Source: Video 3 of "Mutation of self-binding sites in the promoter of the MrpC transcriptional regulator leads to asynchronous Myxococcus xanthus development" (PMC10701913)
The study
The authors ask how control of mrpC expression affects the starvation-induced multicellular development of the bacterium M. xanthus strain DZ2, in which cells can gather into mounds and form spore-filled fruiting bodies. They film strains carrying different versions of mrpC or its promoter.

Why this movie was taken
To record development of a strain lacking native mrpC and instead making MrpC fused at its C-terminus to mNeonGreen, from the wild-type mrpC promoter at the attB site. Cells grew as a layer on the bottom of a 96-well plate, then medium was replaced with starvation buffer (submerged culture, 32°C). The centre of one well was imaged in a plate reader every 30 min from 0 to 72 h after starvation. The frames are greyscale; no fluorescence is shown. Single panel, with printed clock. Scale bar 250 µm.

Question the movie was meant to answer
How does a population of this strain organise over 72 h of starvation, and how do any structures that form behave over time?

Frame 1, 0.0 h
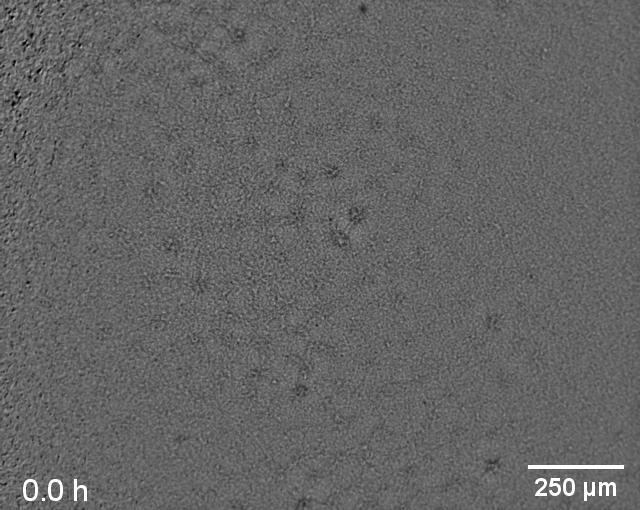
The system is a dense layer of *Myxococcus xanthus* rods that has just lost its nutrients. Individual rods, only several micrometres long, are not resolved here, so this unlabelled movie reports how the population is distributed: local piling of cells darkens the layer. In work on wild-type cells, starvation triggers the stringent response and a regulatory cascade in which MrpC, a CRP-family transcription factor, accumulates and, with FruA, activates developmental genes. Gliding cells then gather into mounds, and many of those inside become spores, while others lyse or remain outside as peripheral rods. MrpC also represses its own promoter in DZ2, so its level and timing should influence when cells aggregate and whether the mounds settle. Here the only MrpC is the mNeonGreen fusion, and the movie tests how a population relying on it organises.

At 0 h the population is still an undeveloped mat, nearly even across the well centre, with no compact mounds. A few faint, ragged patches, roughly 30–50 µm across, are probably small clumps left from growth rather than starvation-induced aggregates, since development has had no time to act. The coarser texture along one side may reflect uneven cell cover, though uneven focus or illumination could also contribute.

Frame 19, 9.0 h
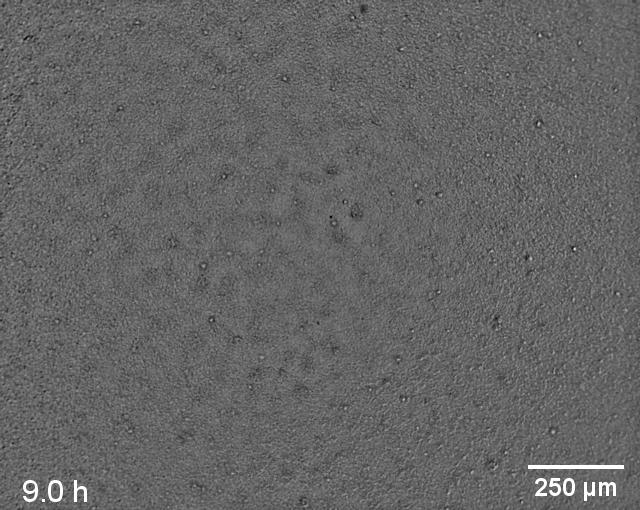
The population stays in its pre-aggregation phase, with no mound forming over these first 9 h. That fits development as a slow programme: in wild-type *M. xanthus*, cells spend the early hours of starvation shutting down growth, exchanging signals and accumulating MrpC before they gather. Whether the fusion protein is accumulating here cannot be seen.

The faint patches sharpen slightly by 1.5–3 h, then fade. The most distinct ones stay in place without growing, which supports their being clumps left from growth rather than aggregation centres recruiting cells.

From about 4.5 h, compact specks roughly 10–20 µm across become more common, and the layer turns grainier, especially on the side that began smooth. The specks are too large to be single rods and do not consistently persist in the same places, so they are probably small, loose cell clusters or material shed from the layer. The graininess may reflect cells rearranging locally, but the initially coarse side smooths meanwhile, so a focus change probably contributes.

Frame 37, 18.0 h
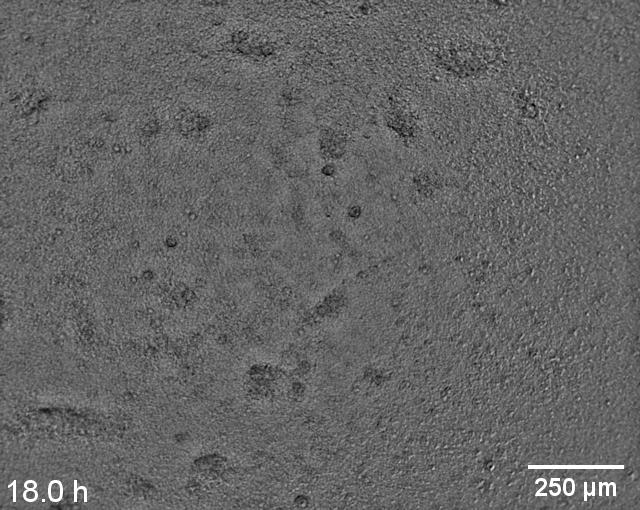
The population has now left its pre-aggregation phase: cells are piling into loose, multilayered aggregates. The layer only grows steadily grainier until about 13.5 h, coarsens more by 15 h, and by 16.5 h shows thickened patches, including an elongated one. Between 16.5 and 18 h many more darken, mostly ragged and about 60–170 µm across, with the elongated one reaching roughly 200–250 µm. This abrupt onset suggests a coordinated switch in motility: in wild-type cells, MrpC and FruA activity with C-signalling alters reversals, and tracked cells reverse less often while heading toward an aggregate and slow down inside it (PMC10654071).

Because MrpC and FruA are crucial for aggregation in other work (PMC4320627), the fusion is probably functional here. The side with few aggregates may be lagging or have different cell cover.

At least four of the most distinct early patches stay in place and condense into compact, round bodies about 30–40 µm wide, so cells also tighten where growth-phase clumps lay. Most new aggregates arise elsewhere, so it is unclear whether these clumps recruit cells.

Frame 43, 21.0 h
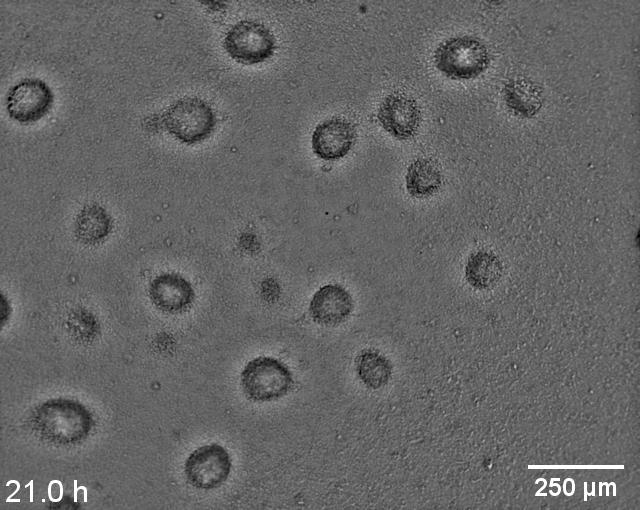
The population is now consolidating its loose aggregates into compact mounds. Most of the change comes between 18 and 19.5 h: ragged patches become rounded, sharply bounded bodies, mostly about 90–130 µm across, and the elongated one shortens from roughly 250 to 180 µm, reaching about 165 µm by 21 h. The surrounding layer smooths meanwhile, as expected if cells are leaving it for the mounds. Dark rims and brighter centres in the larger ones probably reflect light bending through thick domes.

From 19.5 h the pattern changes more slowly, and larger mounds gain while smaller ones lose. Two satellites disappear into adjoining mounds, a third is reduced to a tail, and several isolated small aggregates shrink. Cells probably leave small aggregates more readily than large ones: in tracked *M. xanthus*, smaller aggregates are likelier to disperse because approaching cells reverse sooner (PMC10654071). The grainier side lags but now has mounds too.

The compact round bodies fade while mounds grow elsewhere or beside them, so these early clumps do not appear to seed the mounds. Spore formation cannot be judged here.

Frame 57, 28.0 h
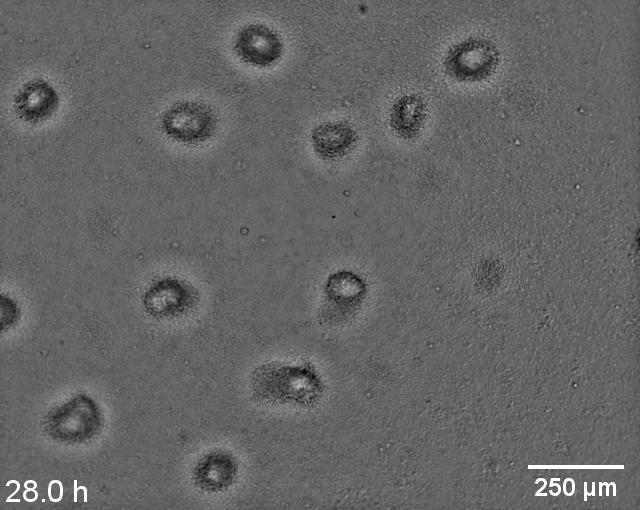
The population is now sorting its mounds, and then several survivors lose their stable form. Until about 24.5 h the larger mounds tighten into dark-rimmed domes with bright centres, while smaller ones fade in place: the smallest are gone by about 23.5 h, and intermediate ones follow by 25.5–27 h. A late mound on the grainier side first firms up, then fades too. Without visible fusion or bursting, cells probably glide out of weak mounds, and some may join larger ones.

From about 25.5 h, and faster after 27 h, some survivors become lopsided. Relative to the slight drift of the whole view, two central mounds push one edge outward by roughly 45–60 µm while loose material remains behind, in different directions, so drift cannot explain it. Many cells are probably still motile and moving collectively, rather than immobilised as spores. Imperfect MrpC autoregulation by the fusion could contribute, but this movie cannot test it.

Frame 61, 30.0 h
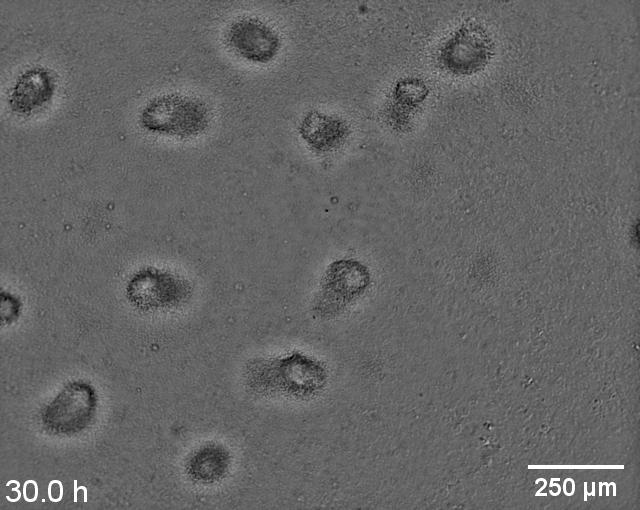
The mounds are becoming mobile across much of the population: several now have a rounded, ring-like leading dome and a thinner, granular trail of cells. After allowing for the view's drift, the two central domes advance by about 25 µm over 2 h while their trails persist. A third begins to split into head and tail, and two mounds on the other side extend the opposite way by roughly 25–40 µm. Such divergent headings argue against flow in the well and favour motion generated within each mound.

The advance is gradual, about 10–20 µm/h, far slower than single *M. xanthus* cells typically glide. Cells inside are therefore probably still reversing or circulating, with a small net bias outward on one side, rather than migrating straight ahead. The trails may be cells left behind or following.

Other mounds move little beyond the drift, but several lose their bright centres, perhaps because their domes flatten or reshape. The last weak aggregate on the grainier side has nearly dispersed. No mounds fuse, and nothing yet suggests they are settling into fixed fruiting bodies.

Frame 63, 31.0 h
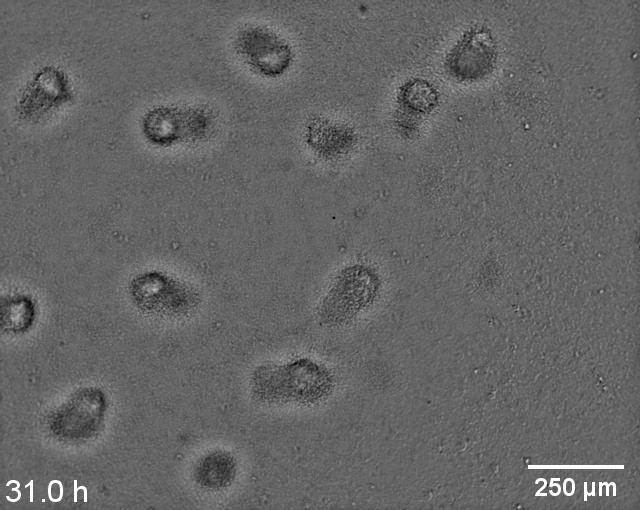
The mounds keep breaking symmetry, but their motion is becoming unsynchronised. After allowing for drift, the mound near the left edge sends its bright dome about 25–30 µm away from a ragged tail in 1 h, while a neighbour's ring-like head moves about 10–15 µm the opposite way and a waist forms between it and its stationary tail. The uppermost mound, previously a compact oval, now also has a ringed head.

By contrast, the two central mounds that led this behaviour barely advance, and after 30.5 h their ringed domes become paler and granular, less distinct from their trails. Their cells are probably spreading back into a flatter layer, perhaps as reversals redistribute them, although a focus shift could contribute. In the small split mound, the head widens as its tail shrinks, which supports my suggestion that some trail cells follow.

The lowest mound only drifts with the view, so movement is not universal. No mounds fuse.

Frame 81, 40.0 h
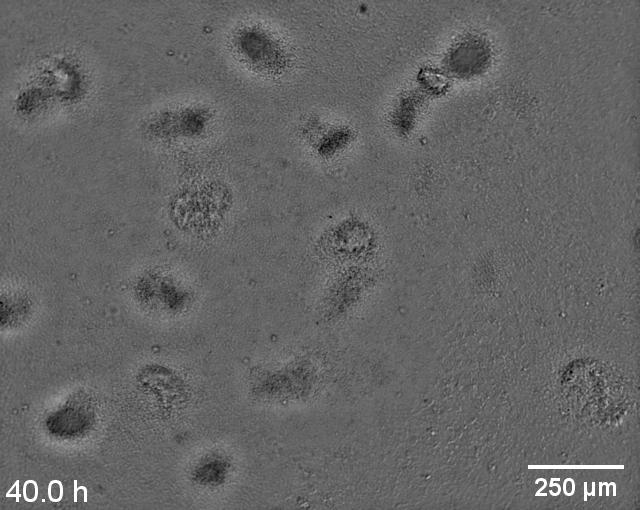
The population is now dividing its mounds into two parts: a travelling group of cells and a darker remnant that stays behind. Several ringed domes detach between 35.5 and 40 h. The upper-left dome first swings around its mound, then separates and travels about 160 µm in 4.5 h, roughly 35 µm/h and faster than before. It widens to about 160 µm and turns granular, as if its cells were spreading. The lower-left mound releases a similar group. The remnants persist, so trail cells seem mostly left behind rather than following; they may include sporulating cells, but that cannot be judged here.

The central domes had only paused: one blurs around 35.5–37 h, then re-forms a ring and leaves its trail, while the other detaches by 37 h and disperses. Such cycles suggest cell alignment and cohesion repeatedly build and fail. Another granular group enters across the grainier side, so roaming extends beyond this view. At upper right, a compact bright body now bridges two aggregates, although fusion is not established. The lowest mound stays put but shrinks.

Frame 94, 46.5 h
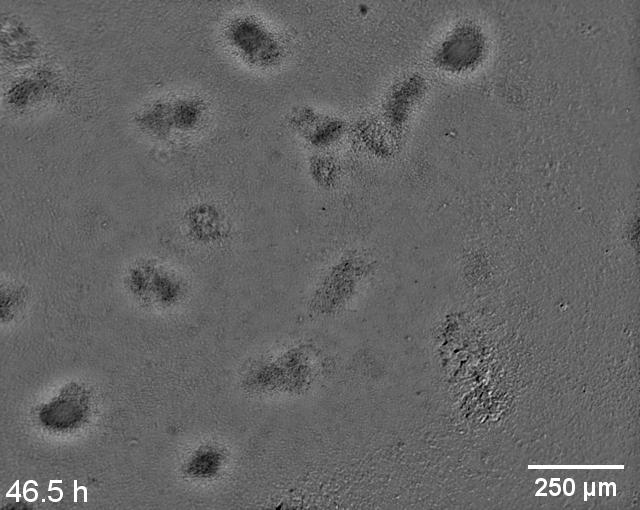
The population now behaves as two groups: stationary dark remnants and roaming, granular swarms that repeatedly spread, split and regroup. Spreading is therefore not the terminal dispersal my last note hinted at. The upper-left swarm divides into two lobes by 41 h, touches a remnant, re-forms by 43 h, then contracts from about 160 to 100 µm. Another leaves its central remnant, thins by 42 h, travels about 150 µm to a neighbouring mound, widens beside it and ends in two pieces. A third crosses the grainier side at roughly 50 µm/h, lengthening to about 300 µm.

This fluidity suggests cells held by weak, changeable contacts and local alignment. Contact does not ensure merging, but the bright body at upper right presses against the dark round mound and disappears by 43 h, probably absorbed. A faint stream links the shrinking lower-left swarm to a mound before the swarm vanishes, so its cells may have joined it.

The remnants barely move beyond the drift, perhaps because they hold more non-motile or sporulating cells.

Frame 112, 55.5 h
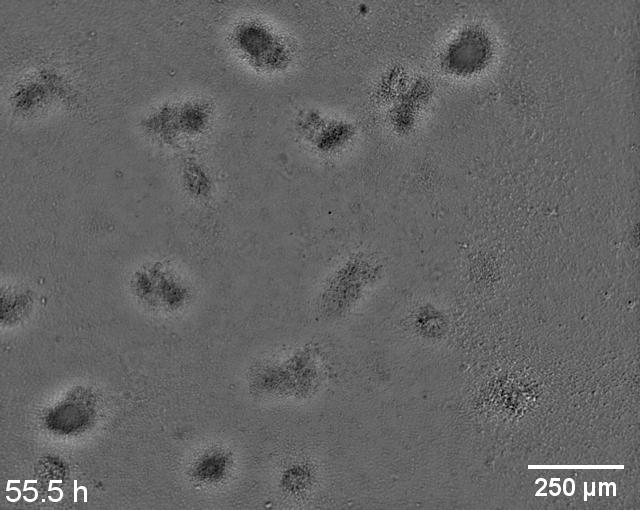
The roaming swarms keep cycling between spreading and condensing, while the dark remnants hold their places and most of their form. On the grainier side, the 300 µm swarm divides by 48 h into two compact bodies. One crosses toward the centre at about 40 µm/h until 51 h, then backs up by about 55 µm and shrinks to roughly 75 µm; the other heads away and spreads again. A swarm entering from the lower edge likewise advances, stalls, retreats and contracts. These turns argue against flow and suggest that each group's net polarity can flip, probably through changes in cell alignment or reversals.

The upper-left swarm nearly dissolves by 51 h, then re-forms by 54 h at about 70 µm, so some of its dispersed cells probably stayed close enough to regroup. Not every swarm recovers: one beside the left-edge remnant tightens into a small bright ring by 49.5 h, then disperses there by 51 h. The two central pieces become one ringed body by 48 h, probably by merging; it leaves one mound and stays against its neighbour as a distinct lobe. Several swarms are now smaller, perhaps because they shed cells.

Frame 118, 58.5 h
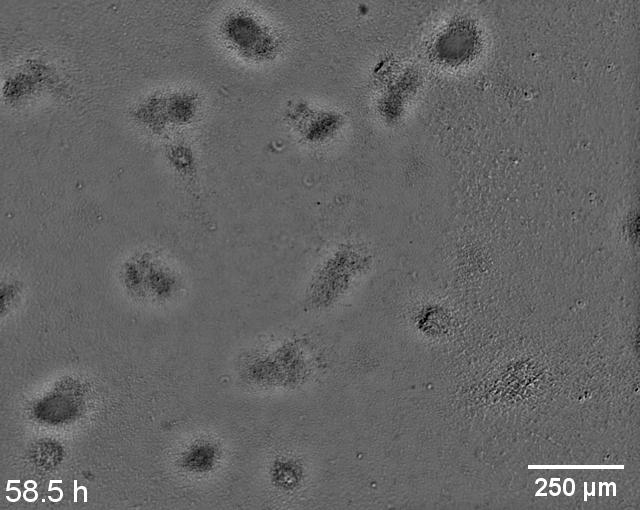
The population stays split into fixed remnants and mobile swarms, but the swarms now make only short moves. The dark remnants shift together with the view and keep their arrangement and internal lobes, so any cells moving inside them produce no net migration.

Beyond that drift, the compact swarm that had crossed toward the centre keeps heading back to the grainier side, about 40 µm in 3 h, with a sharper dark margin. It therefore continues its earlier retreat at a similar pace, which supports net polarity that can flip and then hold for hours. The large grainier-side swarm advances about 50 µm away from the centre and becomes streaked, probably as its cells align.

Two small swarms edge toward neighbouring remnants: the upper-left one by about 30 µm, becoming rounder, and the lower-left one by less. Neither merges, so attraction cannot be separated from chance heading. The lobe beside the upper-right remnant looks smaller at 58.5 h, with a dark, sharply edged body at its tip, but a focus change may contribute. At about 10–17 µm/h, these swarms are slower than the earlier 35–50 µm/h crossings, perhaps because more cells are reversing or losing motility.

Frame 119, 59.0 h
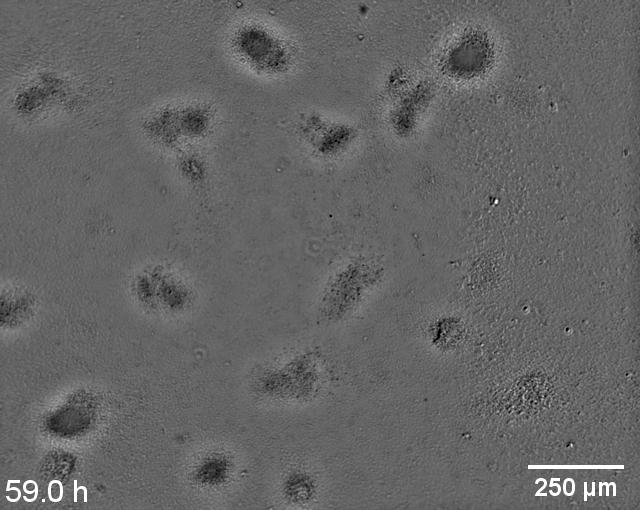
The population barely changes over this half hour: the remnants and swarms keep the arrangement described at 58.5 h. Nearly everything, including a fixed speck on the well floor, shifts together by about 45–50 µm, so this is displacement of the view, not collective migration. Remnants retain their internal lobes, again showing no net movement of the cells they hold.

Beyond that shift, the small upper-left swarm may edge about 10 µm closer to its neighbouring remnant without merging, while the compact swarm near the grainier side keeps its dark margin but makes no clear progress. The lobe beside the upper-right remnant keeps the dark body at its tip, only softer in outline, with granular material around it. The large grainier-side swarm also looks less streaked. Cell alignment may be fluctuating, but because several swarms lose bright centres at once, a focus change is the simpler explanation.

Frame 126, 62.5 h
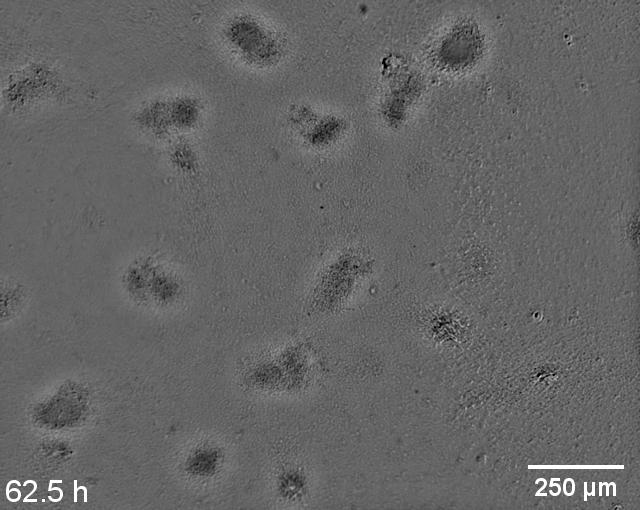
The swarms are mostly reshaping and thinning, while the remnants keep their arrangement, moving only with the view. On the grainier side, the large swarm is drawn out from about 60 h into a faint granular band, and by 62–62.5 h a small dense focus lies at its outer end, about 70 µm farther from the centre. Probably the leading cells stay cohesive while others are left behind, so condensing and shedding can happen together.

The compact swarm advances about 25–35 µm toward the grainier side, but its firm margin frays into radiating streaks, perhaps aligned groups of cells moving outward. The lobe beside the upper-right remnant broadens and coarsens after 61 h without separating, and the sharply edged body at its tip persists throughout, so that packing is a lasting feature.

The lower-left swarm draws about 30 µm closer to its remnant and shrinks to a thin patch, mainly between 61.5 and 62.5 h. Its cells may be joining the remnant or dispersing; no merger is visible. Several remnants on that side pale together, so a focus change may exaggerate the thinning there.

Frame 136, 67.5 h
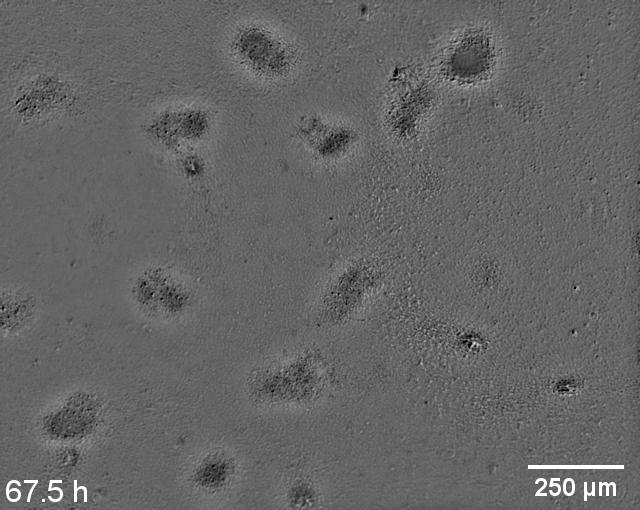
The mobile swarms are condensing while leaving loosely spread cells behind; the dark remnants keep their positions apart from drift of the whole view. The compact swarm moves about 40 µm farther toward the grainier side, slowly and steadily at roughly 8 µm/h, and contracts from about 130 to 75 µm. From 64 h a granular trail is visible on its central side, so its earlier fraying did not lead to dispersal. Farther out, the dense focus tightens and advances about 30 µm as the band behind it fades. Both support cohesive leading cells separating from a less aligned rear.

The small upper-left swarm tightens into a ring-like body without approaching its remnant, and the lower-left patch shrinks further beside its own. The lobe by the upper-right remnant narrows but keeps the sharply edged body at its tip.

Between 64 and 65 h the remnants turn speckled together across the view, and a loose granular zone appears toward the centre. Because they change at once, a shift in focus is the likeliest cause, so the zone is weak evidence for cells spreading; it may show a thin layer of cells that was already there.

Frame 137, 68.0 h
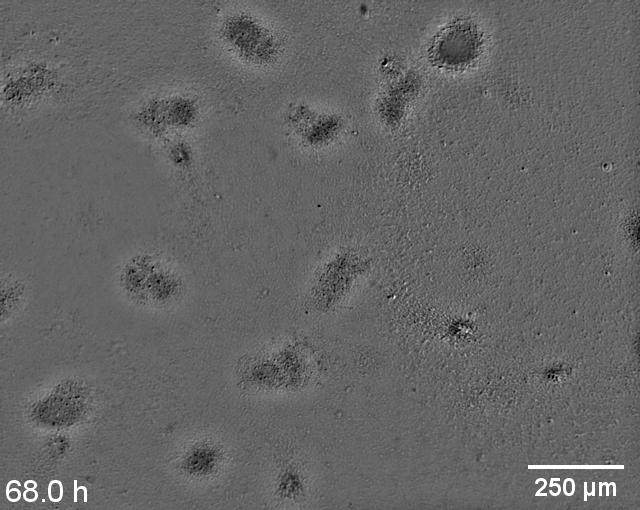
The population barely reorganises over this half hour. The remnants and a fixed speck on the well floor all shift by about 45 µm, so this is movement of the view, and the remnants still show no net migration.

Beyond that shift, the compact swarm near the grainier side and the dense focus farther out make no clear progress, which fits the slow advance noted earlier. Both now show short streaks radiating from their cores, possibly small aligned groups of cells at the margins. The small upper-left swarm, however, loses its ring-like centre at the same time, so a focus change could explain much of this.

The lobe beside the upper-right remnant keeps its small, sharply edged body, so cells stay locally packed there. The loose granular zone toward the centre also persists. Within it, a patch about 100 µm wide stands out beyond that remnant: it lies exactly where a mound faded at about 24–27 h and has stayed faintly visible since. It is therefore that mound's footprint, perhaps matrix or a few cells left behind, rather than cells regrouping.

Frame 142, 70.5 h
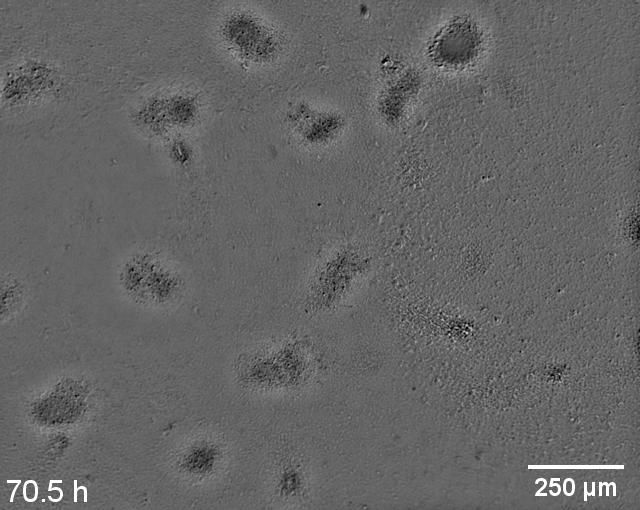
The swarms have all but stopped travelling, while the remnants keep their places and internal lobes. The view has returned to its 68 h alignment, so positions compare directly: the compact swarm near the grainier side has made no measurable advance in 2.5 h, whereas its earlier 8 µm/h would have carried it about 20 µm. Its dense core looks looser and its granular trail persists. The focus farther out also stays put and pales. Cells may be reversing without net polarity or losing motility as starvation continues, but earlier swarms paused and then resumed.

The small upper-left swarm narrows around a bright slit by 69–70 h, and the one near the lower edge also becomes slimmer, probably as their cells align or pack locally. The body at the upper-right lobe's tip varies in sharpness from frame to frame but stays in place. The loose granular zone persists, and the footprint of the faded mound within it neither grows nor tightens, so dispersed cells are not rebuilding a mound there.

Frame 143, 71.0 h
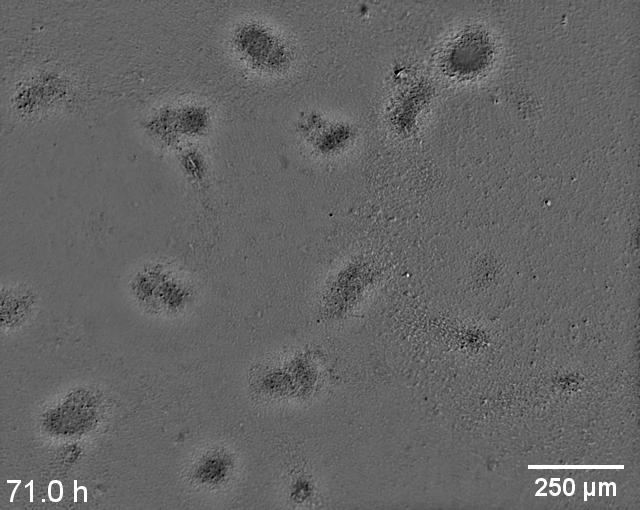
The population makes no net rearrangement in this half hour. The remnants and the fixed speck on the well floor shift together by about 40 µm, so this is displacement of the view. Measured against them, the compact swarm near the grainier side and the focus farther out again make no clear progress. That extends their pause to about 3 h, but loss of motility still cannot be separated from reversals that cancel out.

Local packing keeps changing. The swarm near the lower edge, slim at 70.5 h, is now a darker, rounder body about 55 µm across with a bright centre and a faint granular fringe, so its cells shift between elongated and round packing without leaving. The small upper-left swarm keeps its bright slit. The lobe beside the upper-right remnant looks broader and coarser, still with the sharply edged body at its tip. The loose granular zone and the faded mound's footprint remain in place, with no sign of cells regathering.

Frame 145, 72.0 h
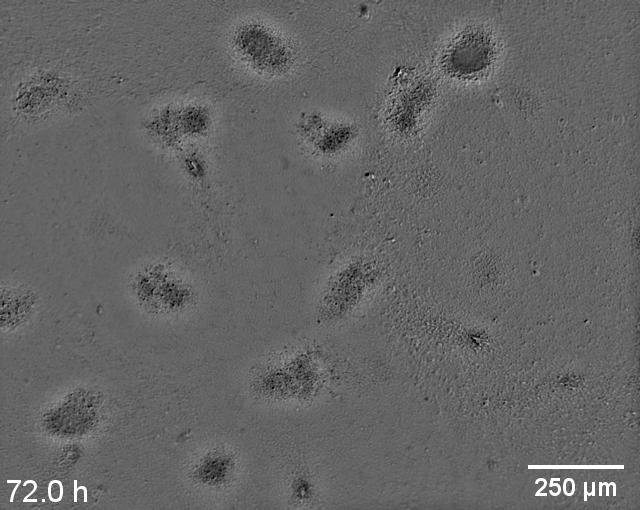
The population ends the 72 h recording still divided into stationary remnants and small swarms, with little net migration in the last hour. The remnants keep their places and internal lobes, while the swarms go on repacking locally. The compact swarm near the grainier side draws its dark core into a smaller, streaked focus, shifting by little more than 10 µm, and its granular trail persists. Its cells may be aligning or packing more tightly without sustained net polarity, but all the remnants sharpen in the same frames, so focus probably accounts for part of the streaking. The focus farther out stays pale and still.

The lower-edge swarm narrows at 71.5 h, then becomes a small body with a bright centre, so its shape is fluctuating rather than settling.

Overall, this population can aggregate, but many mounds later shed mobile swarms instead of remaining whole. Altered MrpC control could contribute, but that needs comparison with the other strains. Whether the remnants contain spores remains unknown.

